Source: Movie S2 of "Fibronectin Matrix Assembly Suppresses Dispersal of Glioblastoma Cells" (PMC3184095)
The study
The authors form three-dimensional aggregates of human glioblastoma cell lines in hanging drops, plate them on tissue culture plastic, measure aggregate diameter over time, and test whether fibronectin matrix assembly affects dispersal.

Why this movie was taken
It is the drug-treated half of a with/without dexamethasone (Dex) comparison. Dex is a synthetic glucocorticoid previously reported to reactivate fibronectin matrix assembly. According to the caption, U87-MG cells had 10⁻⁶ M Dex for 16 hours before aggregate formation, and Dex stayed in the medium during filming. Single panel, greyscale transmitted light, no fluorescent marker, one aggregate on a heated stage. Images every 5 min for 8 h, after about 15 min allowed for attachment; no clock or scale bar.

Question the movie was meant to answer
How do the aggregate and the cells at its edge behave on plastic over 8 hours in Dex, and what contacts do the cells have with one another?

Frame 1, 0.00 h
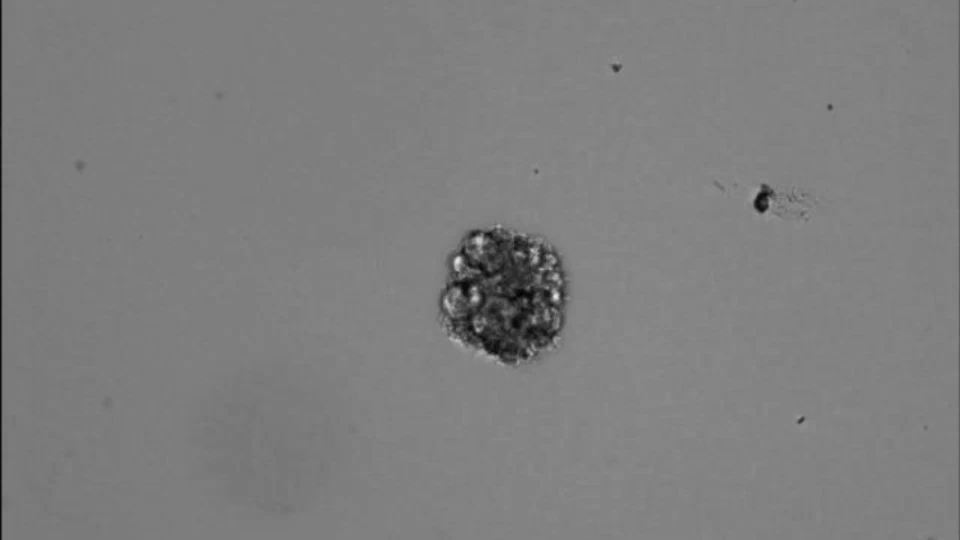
The system is a small cluster of U87-MG glioblastoma cells that has just been moved from a hanging drop onto tissue culture plastic. Two sets of adhesions compete in it. Cells hold one another through cadherins and through integrins bound to shared fibronectin, while cells touching the plastic can use integrins to anchor, push out actin-driven lamellipodia and pull themselves outward. Whether the cluster disperses depends on the balance between traction on the plastic and cohesion plus cortical tension within. Dexamethasone has been reported to restore assembly of fibronectin into fibrils, which could tie cells together; it might also change actin organisation and adhesion to the plastic. The movie tests the behaviour that results, but transmitted light cannot show fibronectin itself, and the treatment rests on the caption.

At the start, the cells are still committed to one another. They form a compact, roughly round mass, thick enough to look dark, with individual rounded cells bulging from its surface, as expected when cells have little spread contact with a substrate. The border is scalloped, and no lamellipodium or escaped cell is evident around it. The aggregate has probably only begun to attach, so its cohesion has not yet been challenged by traction.

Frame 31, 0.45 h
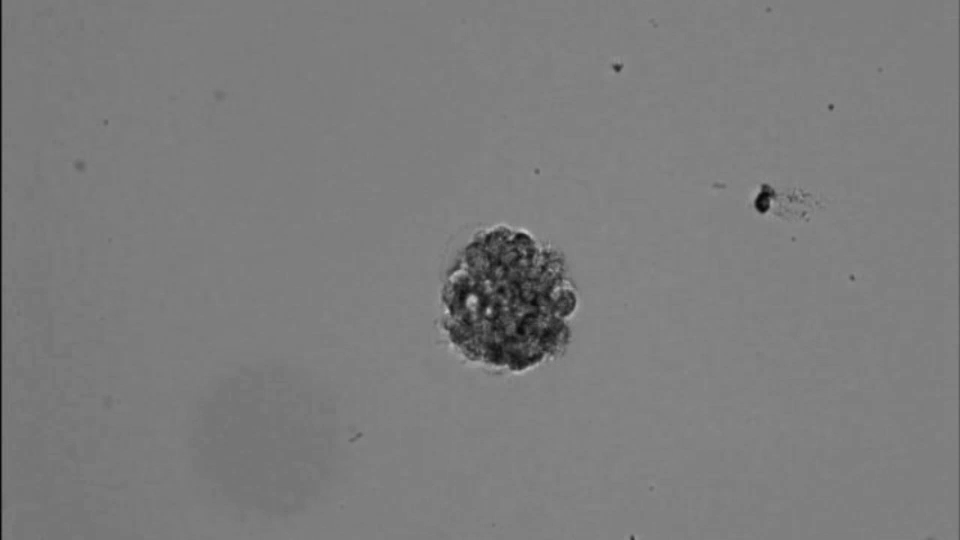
The aggregate is settling and beginning to engage the plastic, while its cells still hold together. Its cells shift against their neighbours: the large rounded cells on one flank lose their prominence, and from about 0.22 h another bulges from the opposite side and stays attached. The outline becomes rounder and only slightly wider. Such rearrangement suggests that the contacts are strong enough to prevent separation yet loose enough to let cells move, with cortical tension probably helping to round the cluster. Some of the change could also come from the mass settling or tilting.

From about 0.30 h, a faint, thin fringe persists beyond parts of the border. It is probably the first lamellipodia, pushed out by actin polymerisation in basal cells whose integrins have found the substrate; a focus halo could contribute, but the fringe is uneven and stands away from the cell bodies. No cell has left, so any traction remains too weak or too recent to overcome cohesion.

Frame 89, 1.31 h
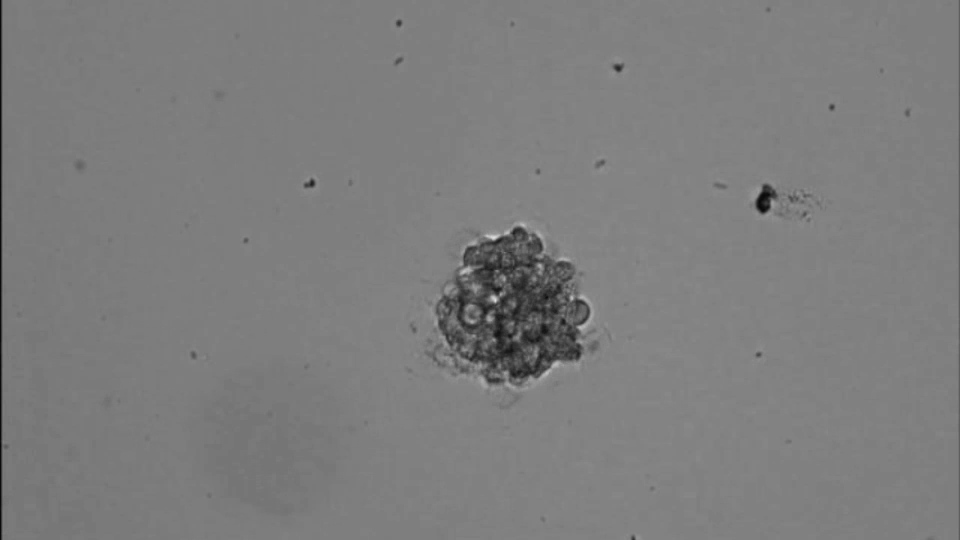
Basal cells are now gripping the plastic and spreading outward, while the cells above remain bound in one mass. The earlier thin fringe has become ragged, flattened sheets: they appear on one lower flank by about 0.73 h, widen there, and later extend from other parts of the border. This uneven, progressive growth favours lamellipodia over a focus halo. Actin polymerisation probably pushes these sheets forward while new integrin adhesions hold them, starting wherever basal cells first gained firm contact.

The aggregate widens by roughly a tenth and its interior looks less uniformly dark, consistent with cells sinking and flattening as traction begins to overcome its rounding tension. The border becomes lobed, and by 1.31 h a notch sets off a group of cells that still stays joined to the rest. Cohesion therefore seems to yield locally without breaking. The rounded cell on the opposite flank protrudes but stays attached, and no cell has clearly escaped. Whether Dex shapes this balance cannot be judged without the untreated counterpart.

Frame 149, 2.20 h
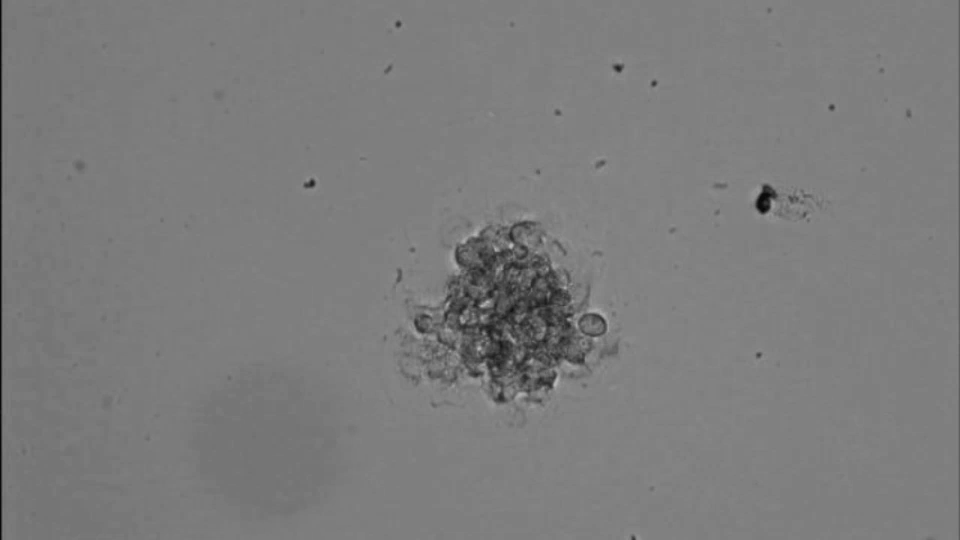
Basal cells are now carrying the spreading outward on most sides, so the cluster is turning from a ball into a mound with a thin skirt. The sheet on the lower flank, already present at 1.31 h, advances steadily and broadens into a granular, flattened apron. Fainter, arc-shaped edges appear beyond the opposite border from about 1.6 to 1.9 h, probably new lamellipodia. The thick core hardly widens while this skirt grows, suggesting that cells gripping the plastic move out from beneath neighbours that still cohere. The core also lets more light through and its cells are easier to tell apart, consistent with thinning.

The notch noted earlier becomes less distinct without releasing its group, so cells are still rearranging. The rounded cell on one flank is pushed or carried outward and is nearly clear of the core by 2.20 h, beside a spread sheet; a smaller one protrudes opposite from about 2.05 h. Both stay round, so they look loosely held rather than actively crawling, and a remaining tether cannot be excluded.

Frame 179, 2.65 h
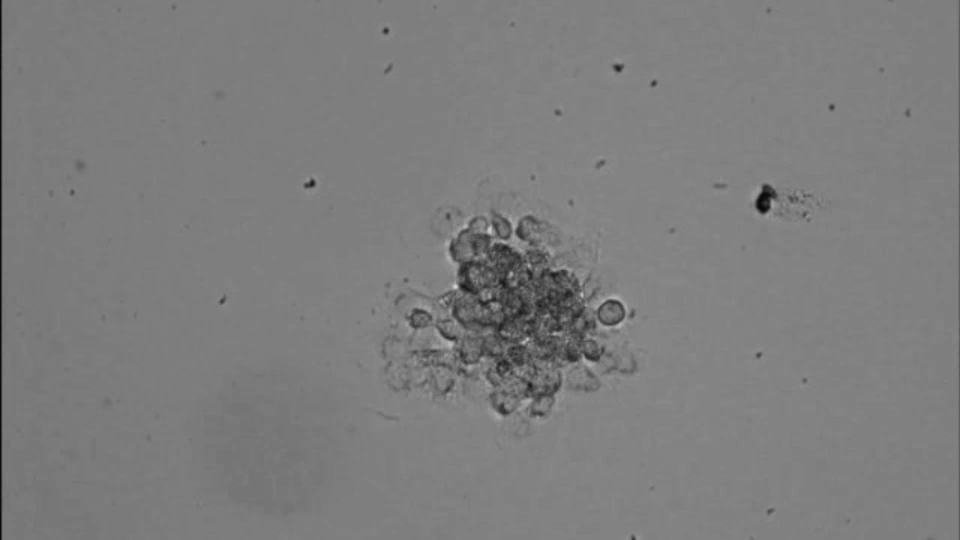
Traction at the base is now loosening the cluster's edge: border cells move apart into lobes and short chains while most remain connected. The skirt keeps advancing, with the apron on the lower flank reaching farther and flat lamellipodia widening on the opposite flank and around the upper border. There, cells that were packed together separate into distinct bodies with gaps between them by about 2.5 h, so neighbour contacts are being given up one at a time, probably as basal cells pull out from under them.

Other contacts hold under load. Beside the apron, from about 2.35 h, a thin process runs taut from the core toward the spreading edge, and a small cell there joins the mass through a narrowed neck and another cell. This suggests adhesions that stretch before failing, although whether fibronectin, cadherins or both bear the load is invisible here. The large round cell opposite drifts slightly farther out without spreading, so it is probably carried, perhaps on a neighbour's lamellipodium. The core's sharper, darker cell outlines may partly reflect a focus change.

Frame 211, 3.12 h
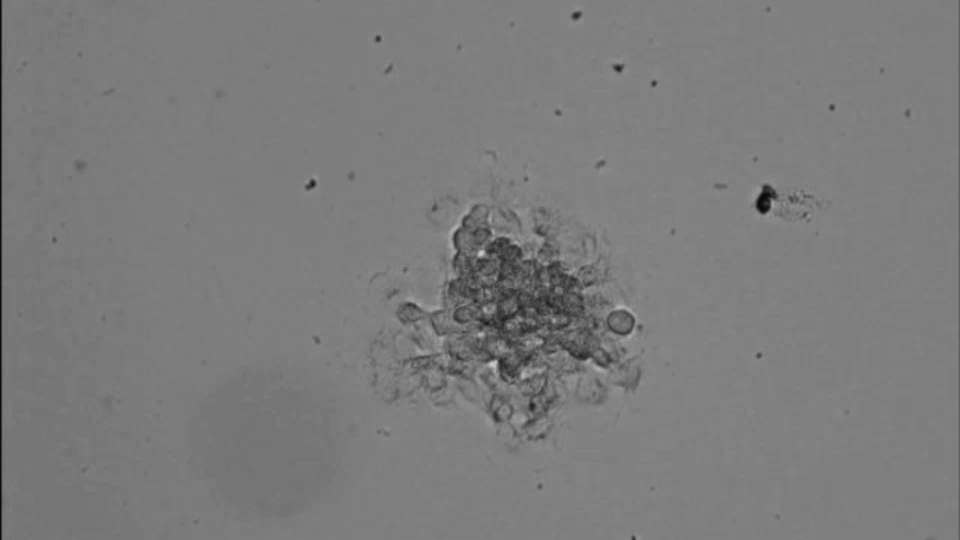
Cells are flattening onto the plastic at the mound's edge, so the spread area grows by about a fifth while the thick core no longer widens. Below the core, the lobe of plump, rounded cells thins from about 2.72 h into translucent, spread cells whose ragged front moves outward. Cells on the upper border opposite the apron also lose their rounded shape and merge into a wide, faint sheet. Integrin adhesions have probably become numerous enough for traction to overcome cortical tension cell by cell.

Contacts change unevenly under this pull. The taut process beside the apron fades from about 2.72 h and can no longer be followed from the core by 2.96 h, so that link was probably given up. The small cell next to it becomes teardrop-shaped but keeps its narrow link to an angular, stretched neighbour, and cells on the opposite flank line up in a short chain pointing outward. Elongated bodies and bright gaps in the lower core suggest that pull is passed inward through cell contacts. A column of rounded cells at the upper border stays stacked, perhaps lacking substrate contact, and the large round cell drifts slightly without spreading.

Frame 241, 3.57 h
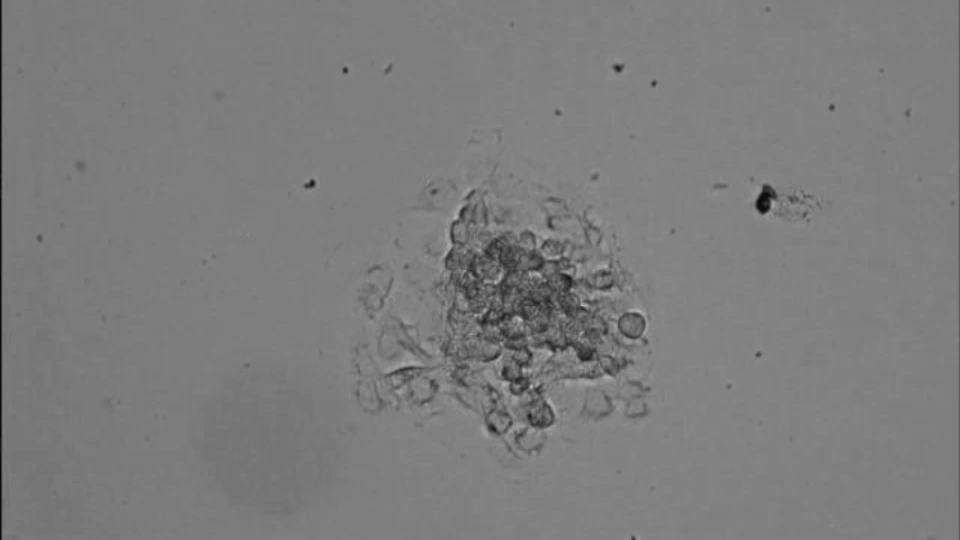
Contacts at the edge are now failing, and some cells are leaving as individuals. The link between the teardrop-shaped cell beside the apron and its angular neighbour is reduced by about 3.20 h; the teardrop cell then flattens and moves outward, with a faint strand apparently still joining the two at 3.32 h. The neighbour keeps its stretched shape until about 3.38 h and is rounded against the core by 3.41 h, when the strand can no longer be seen. This timing suggests that even the thinned contact carried tension and that the neighbour sprang back, or actively contracted, once it gave way.

Elsewhere, traction spreads cells while cohesion breaks up more slowly. Gaps widen between flattened cells around the upper skirt and on the lower flank opposite the apron. Within the apron, an elongated cell keeps a thin tail that reaches back to the core by 3.55 h, so leaving the mound does not at once end contact with it. Below the core, cells string out into a short column of rounded cells from about 3.35 h, probably drawn along by spread neighbours. The stacked cells at the upper border narrow to a point by 3.57 h, so some have probably reached the substrate at last. The large round cell still only drifts.

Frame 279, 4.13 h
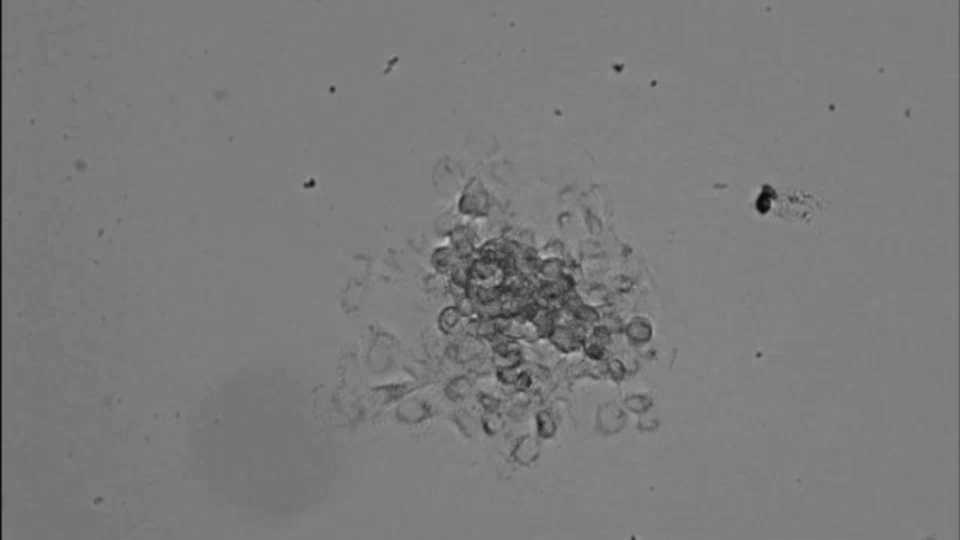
The mound is now being dismantled cell by cell, as basal cells spread out from under it and leave a smaller, still cohesive core. The flank nearest the apron empties fastest: its packed, granular margin thins into separate translucent cells, and by 4.04 h a round cell stands almost alone there, probably left behind as its neighbours flattened. The core narrows into an oblique band of overlapping cells, so cohesion seems to persist mainly where cells lack contact with the plastic.

At the upper border, the stacked column breaks up. Its tip cell broadens into a triangle from about 3.85 h and is nearly clear of the core by 4.13 h, as expected once integrins grip and traction pulls it outward. The elongated apron cell's tail remains drawn out toward the core until about 3.9 h, then its inner part can no longer be followed; that contact may have been released, although a focus shift could hide it. Below the core, a small knot of rounded cells still clings together, while the outer cells thin and separate. The large round cell remains unspread, with core cells now close beside it.

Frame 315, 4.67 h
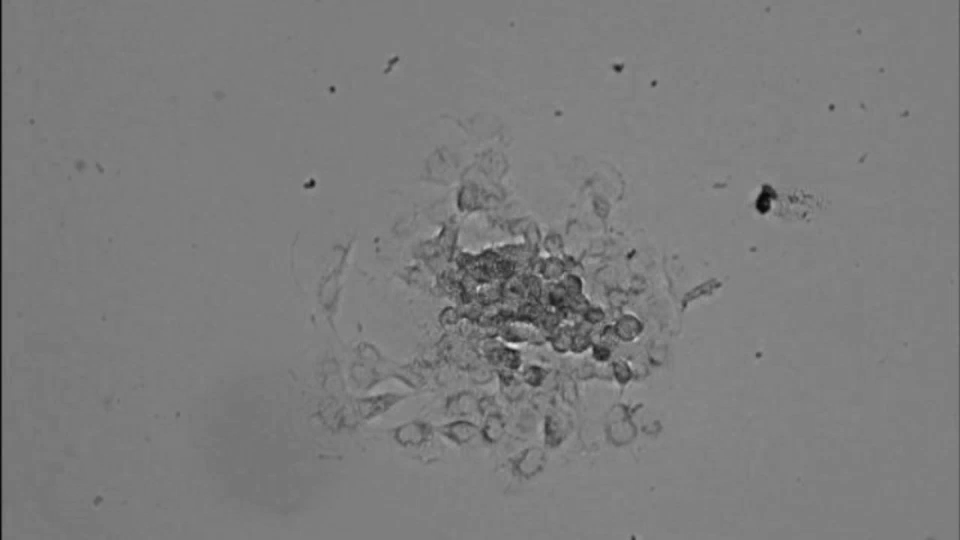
Traction from cells already on the plastic is now opening gaps inside the mound, so the core splits along its edges while its remaining contacts hold. Between the core and the spreading tip cell at the upper border, a clear space grows from about 4.31 to 4.40 h, flanked by stretched cells that still bridge it. A second cleft lengthens below the core and partly isolates the small knot of rounded cells. The core edge facing the upper gap straightens, probably because its cells are under tension; which adhesions resist it is invisible here.

Attachment continues unevenly. The plump cells on the upper flank nearest the apron flatten and elongate by 4.58 h, and a cell at the opposite upper border forms a broad fan, consistent with a polarised lamellipodium. A cell in the lower skirt becomes spindle-shaped. The large round cell instead shifts slightly inward without spreading, so it is probably still tethered to core cells rather than migrating.

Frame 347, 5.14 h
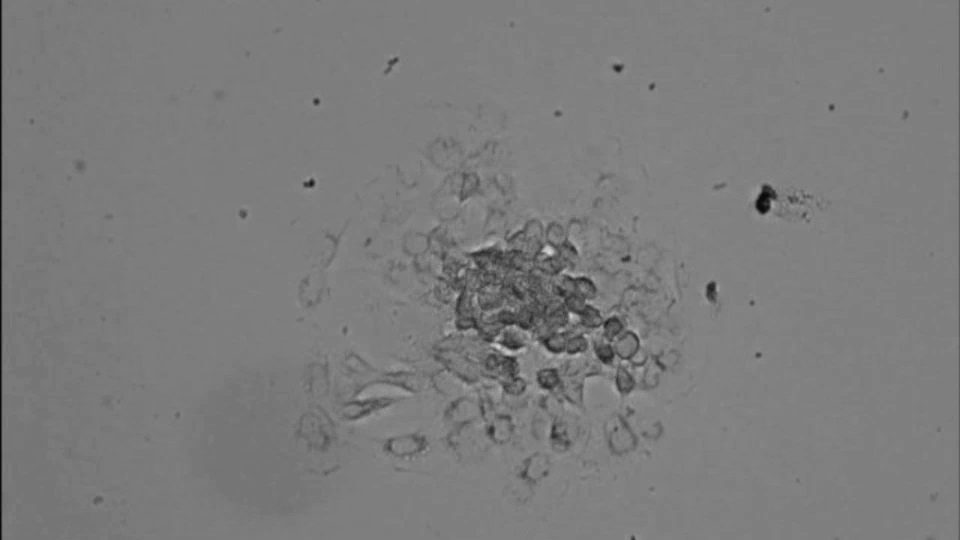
The core is drawing itself together as its links to the spread cells give way, so dispersal now proceeds alongside visible contraction. Across the upper gap, the stretched cells narrow and no longer make a distinct bridge by 5.07 h. Rounded cells then sit on the core's edge, and the protruding row on the apron-side flank is pulled in to form a smooth border. Recoil after lost tension, driven by actomyosin and by contacts that still hold, would explain this, although collapsing upper layers could add to it.

On the opposite flank, the large round cell stays close to its place, still joined to the core through a narrow contact. From about 4.9 h a dark cell overlaps it, and by 5.0 h a second, paler cell of similar size rounds into view just beyond, forming a small cluster at the end of the core. These cells overlap so closely that the original one can no longer be singled out securely. Below the core, one round cell separates from the small knot by 4.91 h, and a nearby spread cell develops concave edges between its attachments, suggesting contractile tension. Cohesion therefore survives in small groups.

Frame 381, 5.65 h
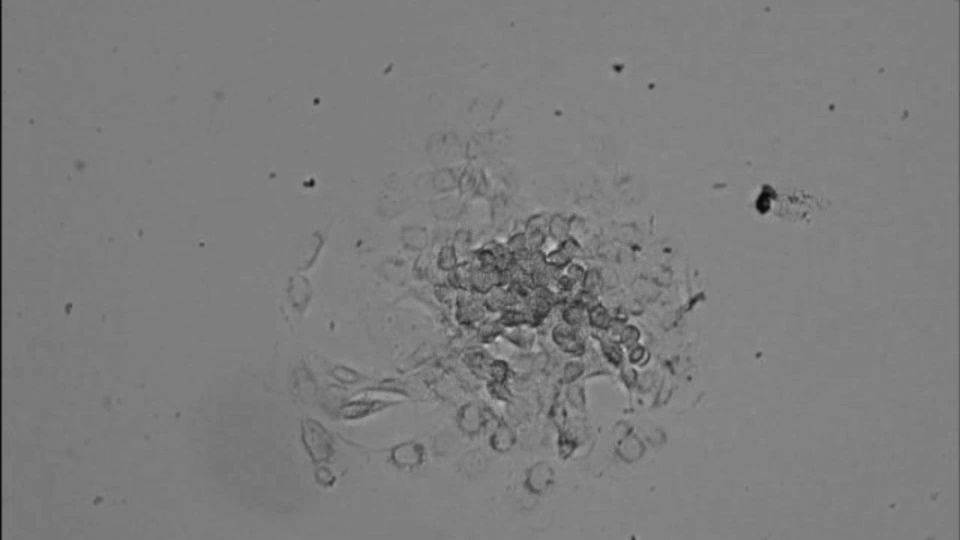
The core is loosening again, so the contraction suggested at 5.14 h was short-lived. From 5.23 h its smooth apron-side border breaks into separate round cells, and by 5.65 h the core is paler and more open, with individual cells easier to tell apart. This would follow if basal cells flatten beneath it and reduce its depth while the remaining contacts rearrange.

Attachment can be abrupt: the dark round cell below the core keeps its shape until about 5.38 h, then is pale and flattened in the next view, by 5.47 h, as if integrin adhesion had suddenly overcome cortical tension. The small knot beside it stretches into a tail. On the opposite flank, the cluster of round cells stays in contact with the core, and more cells crowd into the junction by 5.40 to 5.49 h, so that the two now form one chain.

At the apron's far edge, one broad cell becomes elongated, probably polarising, while a thin process extends toward a neighbour. Long-range contacts may therefore persist or form as cells disperse.

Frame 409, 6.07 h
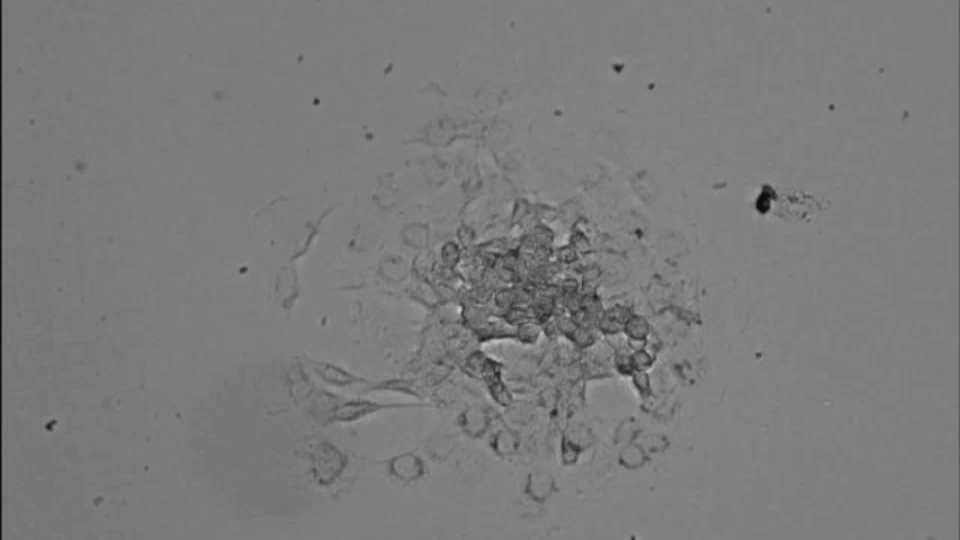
The core is still losing cells to the plastic, while those left behind pull on one another hard enough to shape its edges. Along the upper border, a row of plump round cells holds until about 5.78 h, then becomes thin and angular by 5.86 to 5.93 h. This again suggests that integrin grip overcomes cortical tension quickly once contact is made.

Facing the lower cleft, the core's margin draws into a smooth, dark arch from 5.86 h and the gap widens. Cells there are probably linked in a contractile edge anchored at both ends. The knot across the cleft compacts into a short rod without dispersing. In the chain on the opposite flank, an elongated cell rounds up by 5.86 h against the round end cell and the chain bends, as if an attachment had released.

The elongation of the broad cell at the apron's far edge was not lasting: it has broadened again, and its thin process is no longer visible, so that contact was probably temporary.

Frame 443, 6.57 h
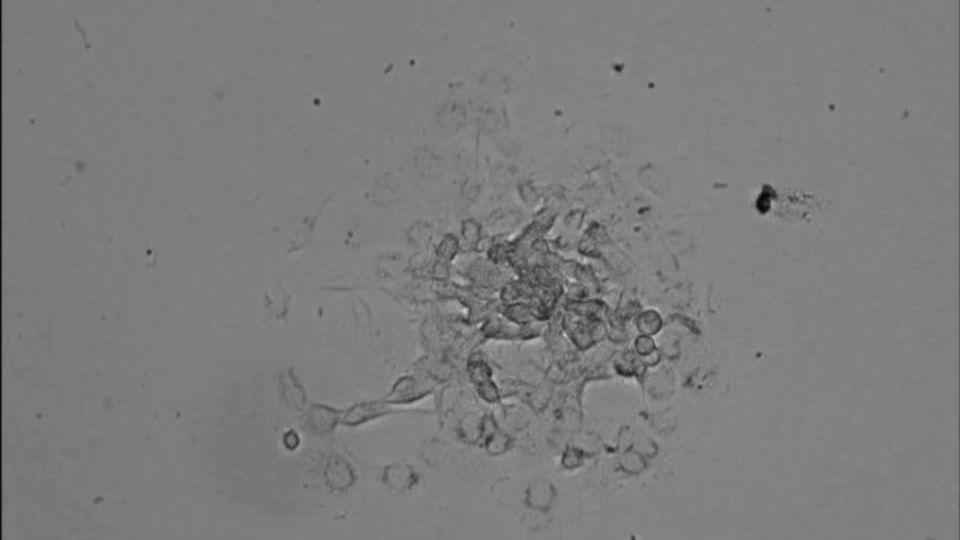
The core is now coming apart into smaller clusters, as spreading cells open the gaps between groups that stay cohesive. Along its apron-side flank, a broad, translucent cell becomes distinct by about 6.32 h, probably having flattened onto the plastic. The opposite part rounds up into a compact, sharply bordered knot, so contacts that survive locally can still draw cells together. At the upper edge, cells form a tapered spike pointing outward by 6.48 h, consistent with traction on their outer ends.

In the chain on the opposite flank, the cells next to the core become pale and spread from 6.16 h, leaving a large round cell, probably the one followed earlier, and two smaller round cells exposed but still unspread. The elongated cell at the chain's end shortens, leaving a thin strand that is probably a retraction fibre.

Outlying spindle cells remain linked end to end. Between 6.41 and 6.48 h one body jumps toward the mound, as if its outer attachment released while an inward link held. Dispersal is therefore not purely outward.

